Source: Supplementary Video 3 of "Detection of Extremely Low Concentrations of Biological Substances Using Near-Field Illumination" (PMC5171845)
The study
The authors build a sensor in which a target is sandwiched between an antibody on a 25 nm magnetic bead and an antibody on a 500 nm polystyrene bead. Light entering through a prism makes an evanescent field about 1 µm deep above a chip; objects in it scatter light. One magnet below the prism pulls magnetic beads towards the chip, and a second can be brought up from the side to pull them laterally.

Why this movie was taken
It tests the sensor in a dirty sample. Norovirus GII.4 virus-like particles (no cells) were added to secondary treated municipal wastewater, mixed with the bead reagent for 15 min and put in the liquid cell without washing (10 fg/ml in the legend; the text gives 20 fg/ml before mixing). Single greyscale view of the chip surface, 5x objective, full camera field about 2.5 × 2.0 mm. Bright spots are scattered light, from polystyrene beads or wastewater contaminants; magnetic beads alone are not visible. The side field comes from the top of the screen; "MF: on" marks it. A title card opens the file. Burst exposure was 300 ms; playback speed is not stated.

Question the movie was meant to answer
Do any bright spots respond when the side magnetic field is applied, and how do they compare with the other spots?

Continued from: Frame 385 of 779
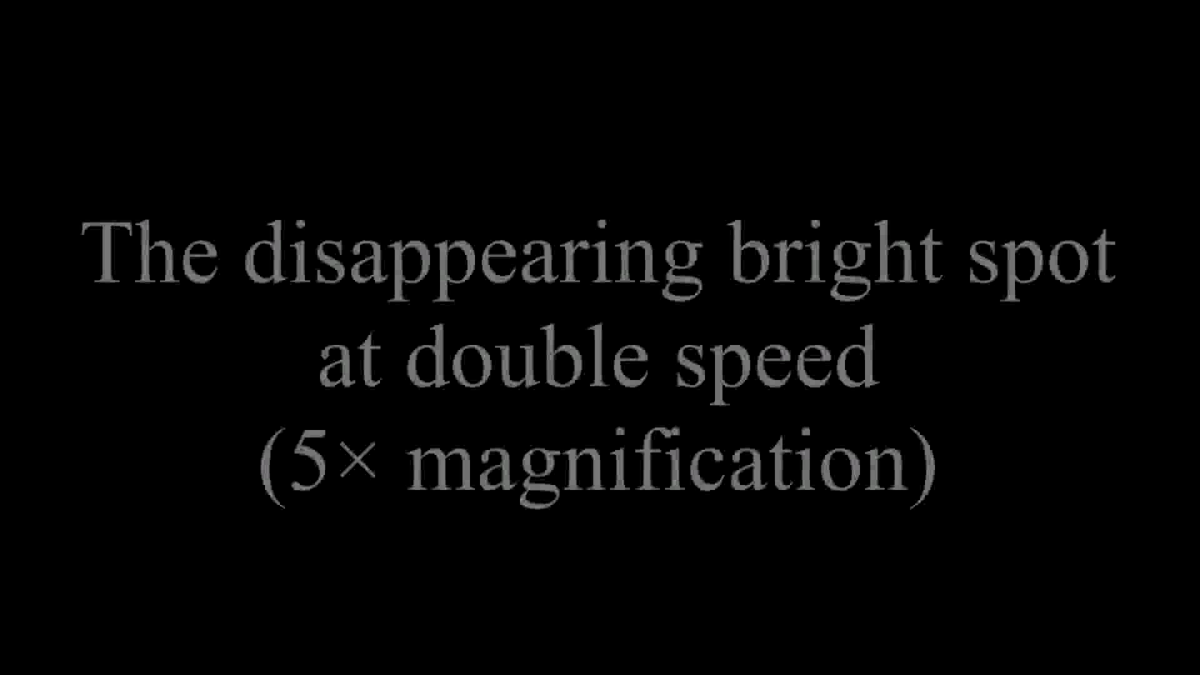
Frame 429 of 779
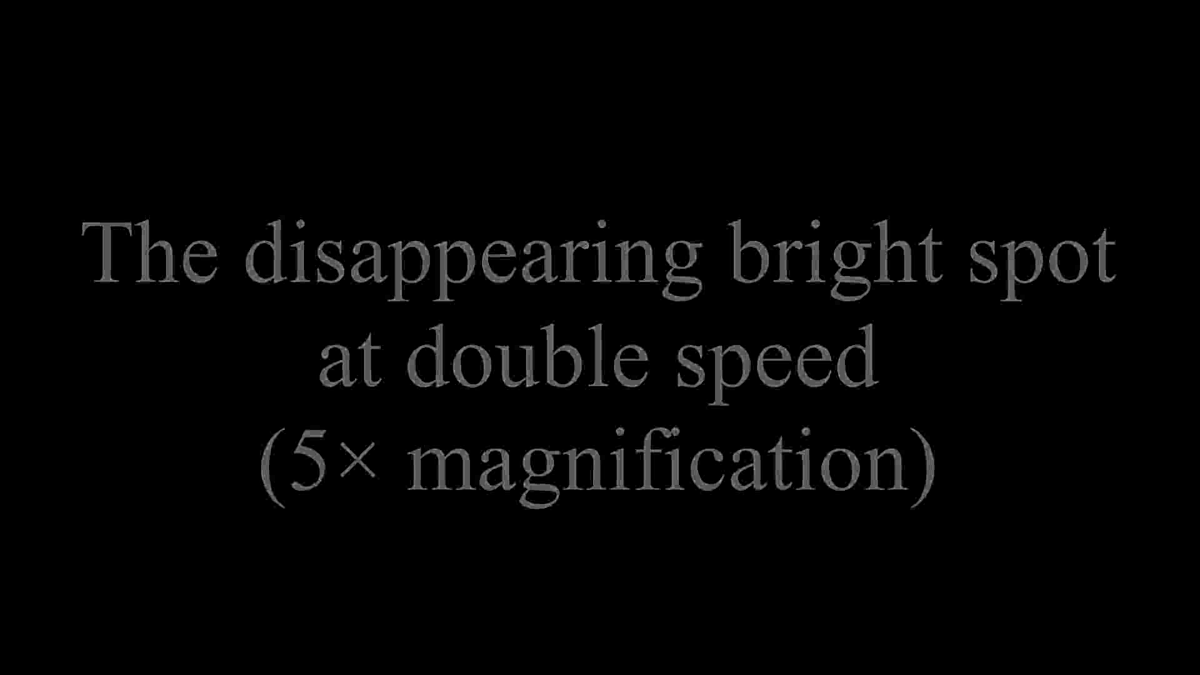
The beads and capsids are out of view again: the title card brightens and fades, so this interval adds no evidence of binding, release or magnetic pull.

The coming disappearance could have several causes. A free 500 nm bead needs only about half a second to diffuse 1 µm, the depth of the evanescent layer, so an unheld scatterer could vanish with no magnet involved. One that stayed bright for a long time and was lost just after "MF: on" would be more telling, because something, either adhesion to the chip or the lower magnet's pull, had kept it down until then. The side magnet could then lift it out of the layer, or drag it so fast that its light smears below detection within a 300 ms exposure. A short trail toward that magnet would favour dragging, while fading in place would suggest lift-off. Neither has been seen yet.

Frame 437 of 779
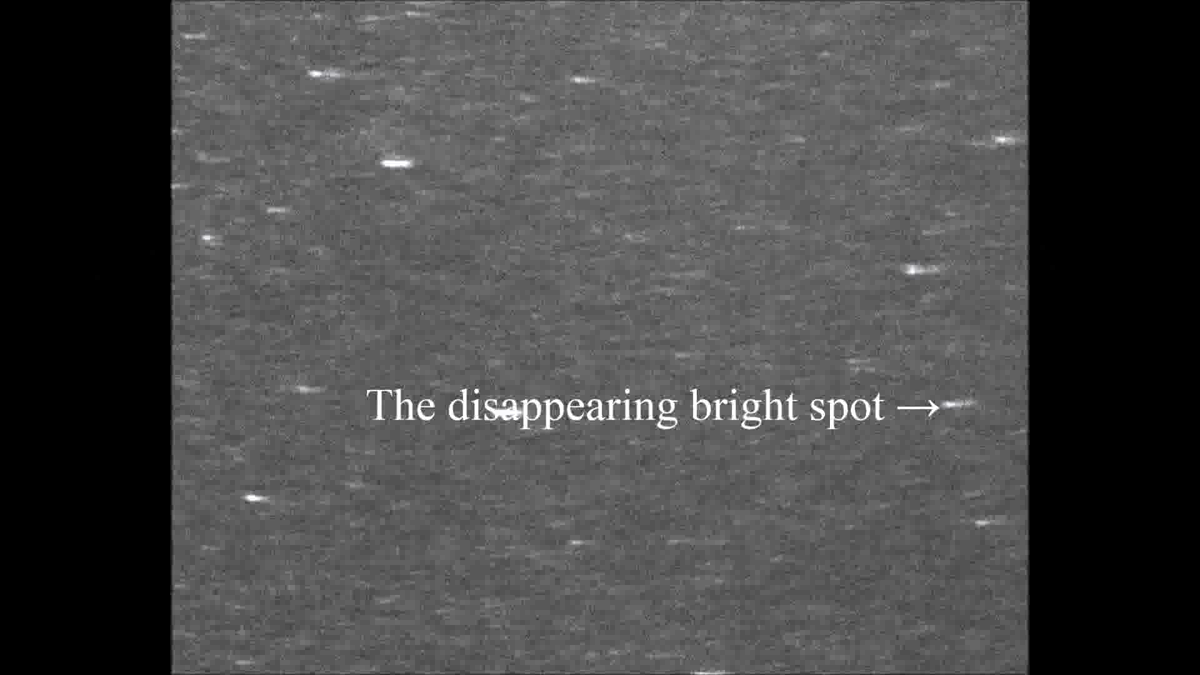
The scatterer the authors say will disappear is lit within the evanescent layer, so this clip, unlike the previous one, starts with a visible candidate right at the arrow tip. No "MF: on" mark is shown, so this is the state before the side pull. The candidate's streak lies along the same line as its neighbours', which points to shared lens blur rather than travel.

It is dimmer than several nearby bodies. That would fit a single polystyrene bead beside clumps or larger wastewater particles, or a body held slightly higher in the decaying field, and says nothing about whether a capsid or magnetic bead is attached.

Its nearest clear neighbours lie roughly 70–80 µm away if the view spans 0.5 mm. They are useful controls: if they keep their brightness when it vanishes, a change in illumination or focus is unlikely. One view cannot yet show whether it is stuck, held down or only passing through.

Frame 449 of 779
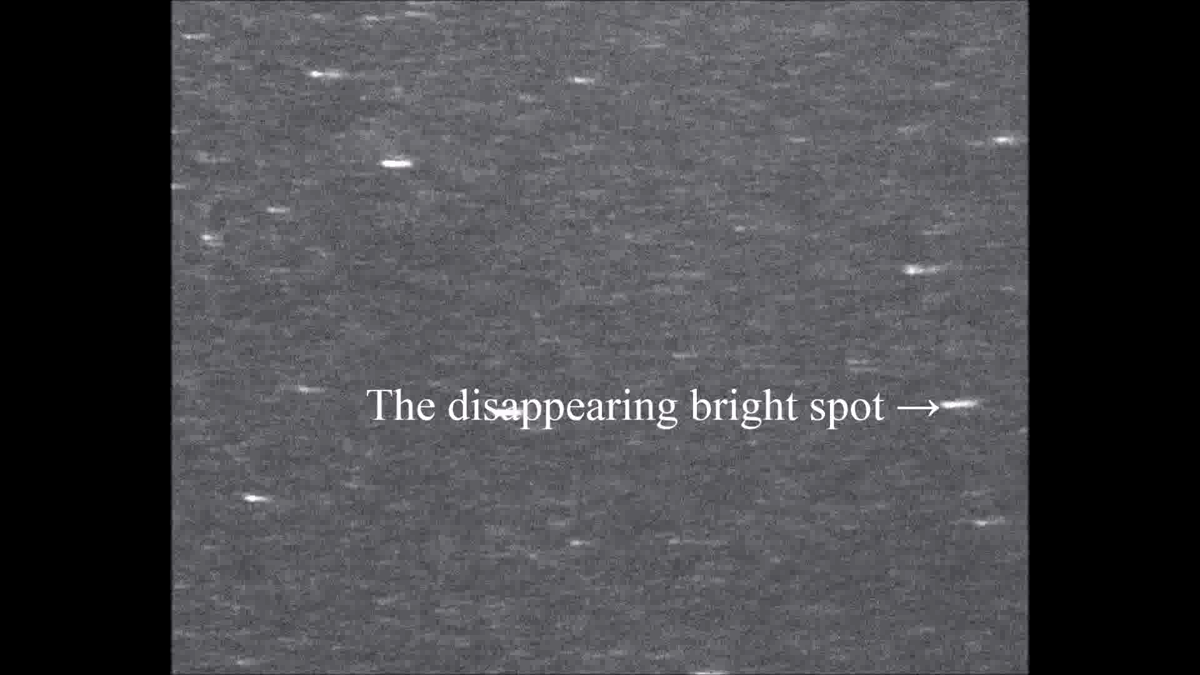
The scatterer marked to disappear first brightens in place, so its coupling to the evanescent field is not fixed. The gain comes in one step at the end, with no visible lateral shift, while its neighbours keep their places and do not brighten with it, which argues against stronger illumination. The earlier views are almost identical down to the background grain, probably a held image, so their stillness says nothing about adhesion.

A bead sinking a few tenths of a micrometre would brighten like this, because the field decays over about 1 µm. The lower magnet could draw a tagged bead down that far, but Brownian motion could do the same for an untagged one, and an uneven clump could brighten by turning. A rigidly stuck single bead is now less likely. The candidate now rivals its bright neighbours, so its earlier dimness was no guide to its size. No "MF: on" mark is shown, so this remains baseline behaviour.

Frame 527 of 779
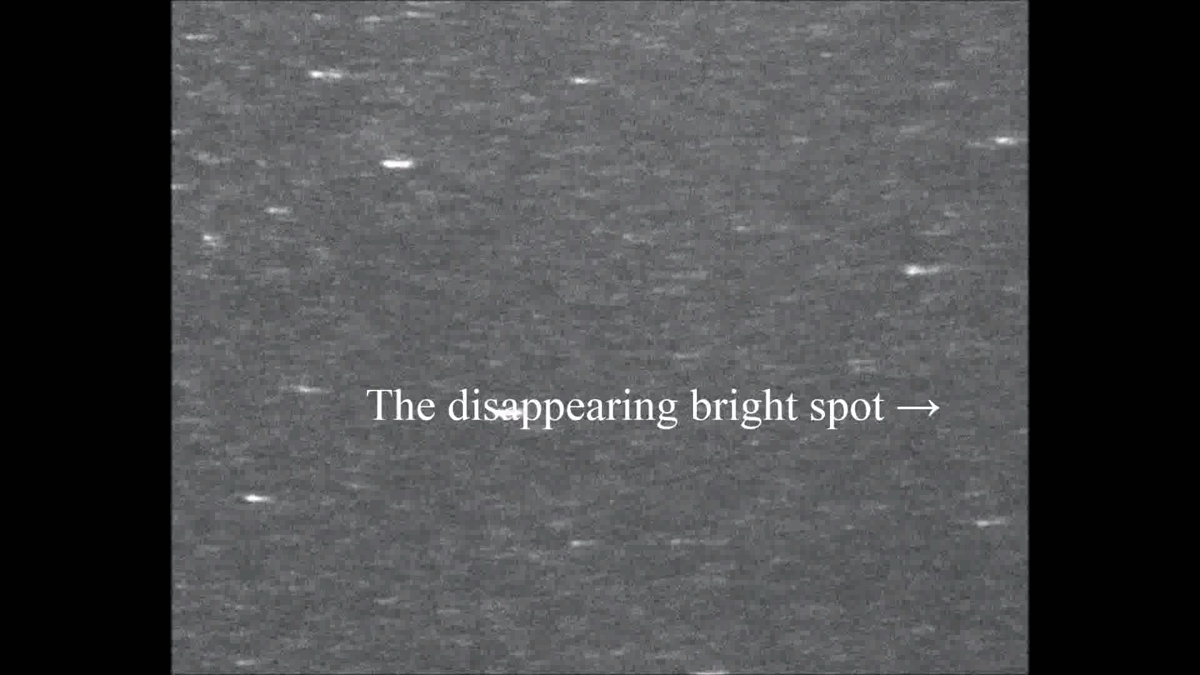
The marked scatterer loses its coupling to the evanescent field and vanishes, but only after flickering. It dims by nearly half around frame 455, recovers fully, drops to a faint trace for one image at 471, and recovers again. At 479 it falls abruptly to under a third, lingers as a trace and reaches background by about 515, without recovering in this interval. It shows no step or trail toward the side magnet, and its neighbours keep their places, so a failing light or focus is unlikely.

The earlier dips suggest a body loosely held and bobbing in height, or an uneven clump turning, while the last loss is different because it persists. Rising a few micrometres through a field that decays over about 1 µm would produce it.

A magnetic cause cannot be judged here, because this clip carries no field mark. Gravity barely holds a 500 nm polystyrene bead: its buoyant weight is about 0.03 fN, so thermal motion could spread it over roughly 100 µm of height. An untagged bead freed from weak adhesion could therefore diffuse away and not return. A tagged complex lifted by a changing magnetic pull would look the same.

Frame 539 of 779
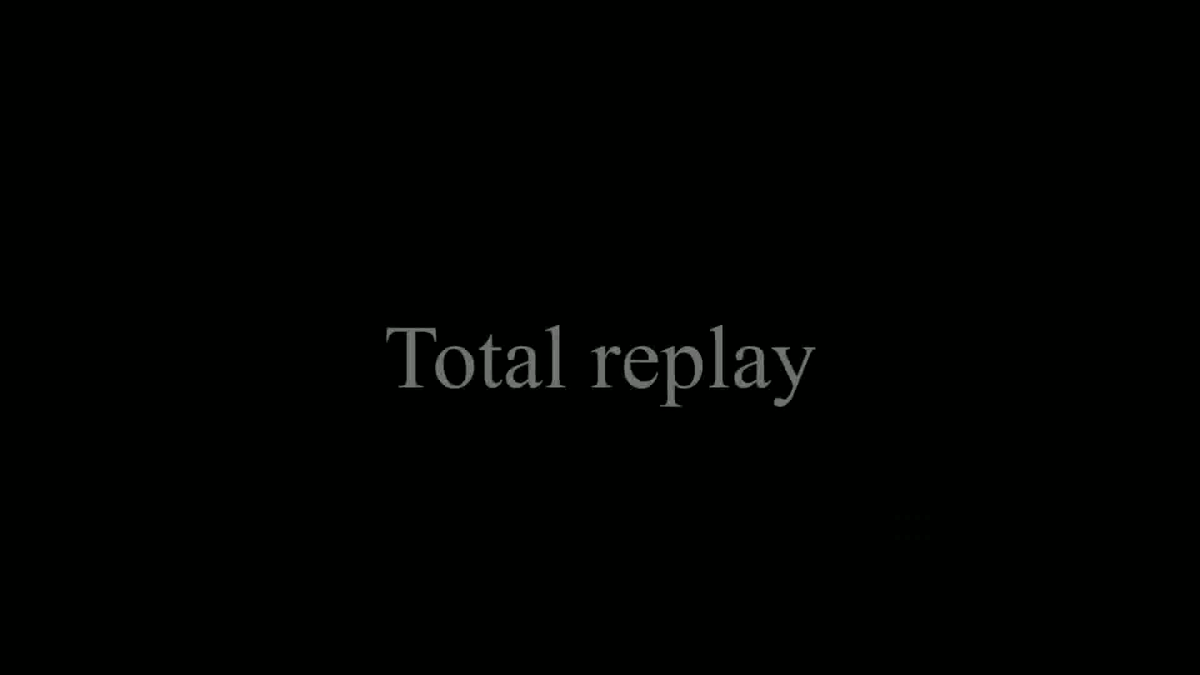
The marked scatterer is still gone when the chip is last seen, with its neighbours in place, so it did not return to the evanescent layer before the clip ended. The rest of the interval is a title card announcing a total replay and adds nothing about binding or pull.

Neither enlarged clip carried an "on" or an "off" mark, so the side field could have been on during either event.

The replay probably shows the same recording again, so seeing the same events would not be independent confirmation. It can still supply the missing timing. If the run and the lasting loss both begin soon after "MF: on" while most scatterers stay put, magnetic tagging becomes more likely. If either begins before it, or unmarked bodies move or vanish just as often, diffusion or weak adhesion would explain as much. The flicker seen before the loss should not be counted as a response, because the body recovered from it.

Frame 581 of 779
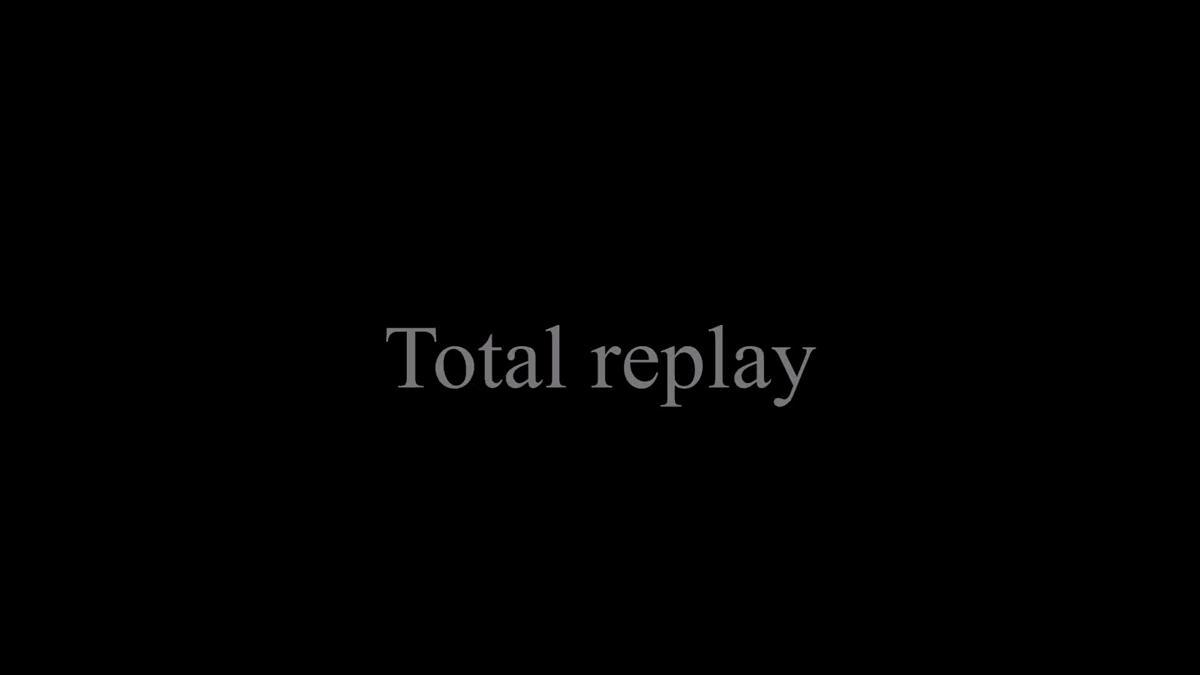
The beads and capsids remain out of view while the "Total replay" title brightens and fades, so this interval adds nothing about binding, release or magnetic pull.

The capsid dose suggests how many responders to expect in the replay. The full field covers about 5 mm² of chip, so if the liquid above it were 1 mm deep (a guess, since the depth is not given), it would hold about 5 µl and only around three capsids at 10 fg/ml. The authors' two marked bodies would fit that number, but only if nearly every capsid had joined both bead types and been drawn down to the chip within the time allowed. Many more responders would point to nonspecific bridging between beads, or between magnetic beads and wastewater particles. A match in number would still not identify the virus without a capsid-free wastewater sample, which these frames have not shown.

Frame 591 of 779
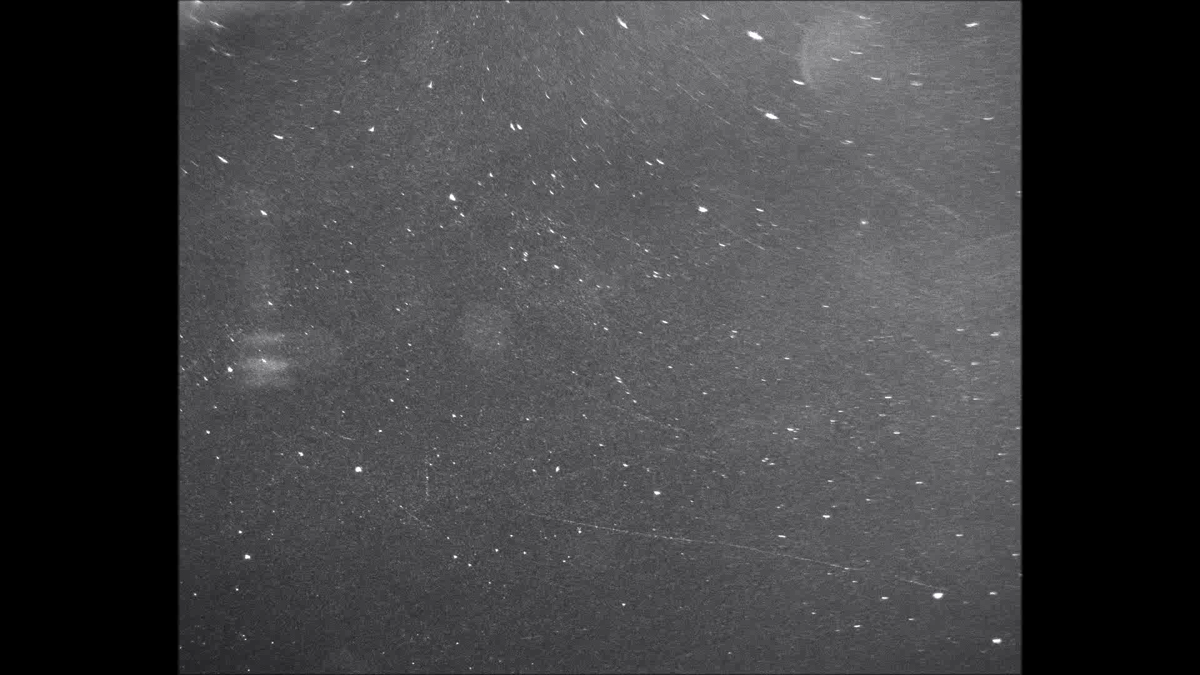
The unwashed mixture is back in full view, with hundreds of beads and wastewater particles lit near the chip and neither "MF: on" nor arrows shown. As the replay starts, this is probably the state before the side pull, but one view shows no motion and cannot tell stuck bodies from free ones.

A few long, thin lines also scatter light, the longest nearly 1 mm. They are unlikely to be bead tracks: covering that length in one 300 ms exposure would take about 3 mm/s, needing tens of piconewtons on a 500 nm bead, and the longest runs mostly across the side magnet's direction. Scratches or fibres on the chip are more likely; if they stay put, they offer a reference for flow and stage drift that does not depend on whether beads are stuck.

Without arrows, all scatterers can be judged alike, so unmarked bodies that come or go will count as much as the authors' two.

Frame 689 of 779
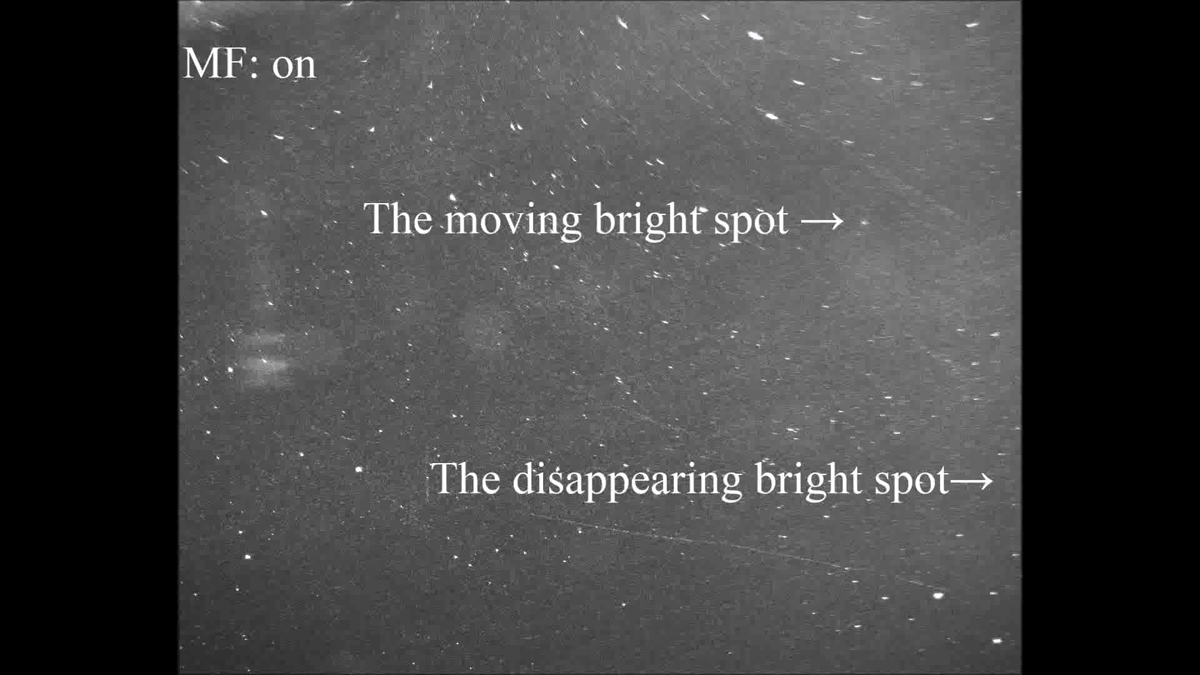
The side field comes on near the end of this interval, with the mark changing from "off" to "on" at about frame 675, and the disappearing scatterer drops with it. Under "off" that body is lit, flickering in place: it dips strongly for single images but recovers each time. As the mark changes it falls to a faint trace and has not recovered by the end. The sequence of flickers and loss matches the enlarged clip, so this is the same recording, now timed: the lasting loss begins at the switch. A pull that frees or lifts a tagged body would fit, but one event in a body already bobbing could still be coincidence.

The moving body is not lit during "off". The bright scatterer to which the moving arrow leads is the fixed neighbour from the enlarged clip, not the runner. A trace barely above noise appears beside the arrow just after the switch, where the enlarged run began.

Nearly all other bodies hold their places and brightness. The long thin lines also stay put, supporting scratches or fibres and ruling out appreciable stage drift. A few unmarked bodies also blink or dim under "off", so flicker by itself needs no side field.

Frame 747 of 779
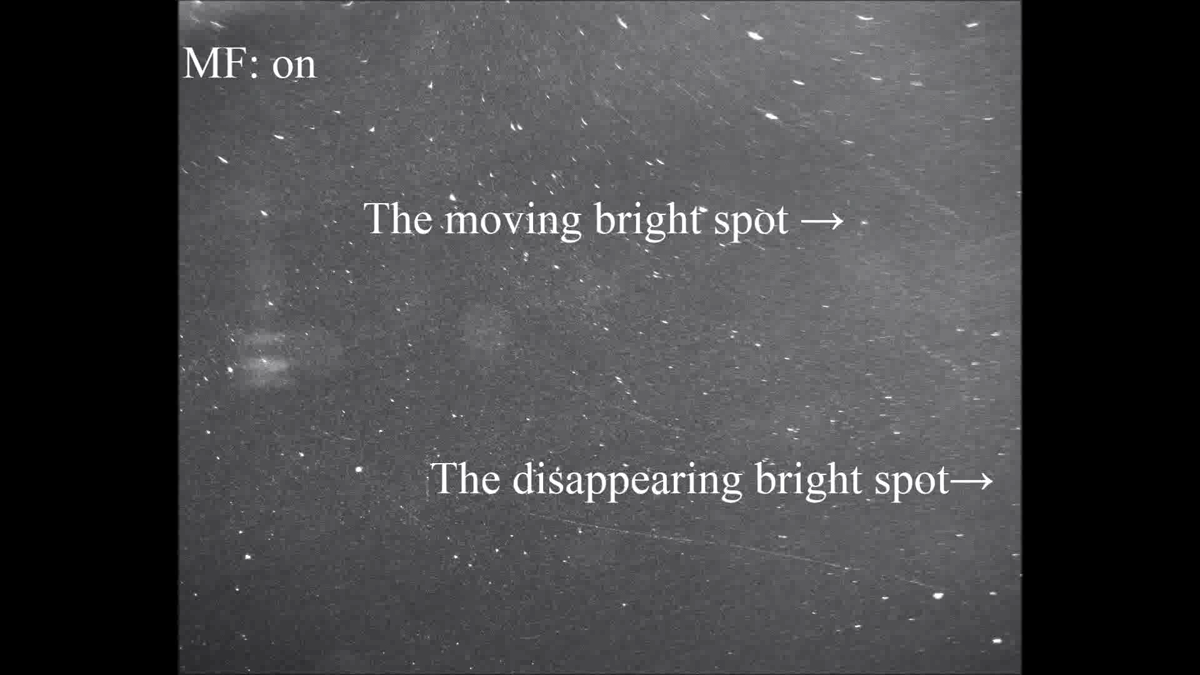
Under the side field, a scatterer lights up and travels toward the side magnet. It is not the bright body to which the moving arrow leads, which is a fixed neighbour and stays put, but a smaller one beside the arrow tip, dark throughout "MF: off". It becomes plain from about frame 713, dims around 729–735, and brightens again, with its position shifted about 10 µm toward the magnet by frame 743. The place, direction and flicker match the run in the enlarged clip, so that run took place with the field on. A magnetically tagged scatterer drawn through the evanescent layer explains it best, although the capsid link is still inferred.

The disappearing body fades from its faint trace to nothing and does not recover, unlike its dips under "off".

Hundreds of other scatterers keep their positions and brightness. Untagged polystyrene and contaminants should do so, but a tagged complex stuck to the chip would also stay, since adhesion is often held by piconewtons while a few 25 nm beads probably pull with femtonewtons. The contrast is not absolute: one unmarked site starts blinking on where nothing was lit before, and another bright body dims to about a quarter, both in place. Brightness changes therefore also occur in bodies that do not travel.

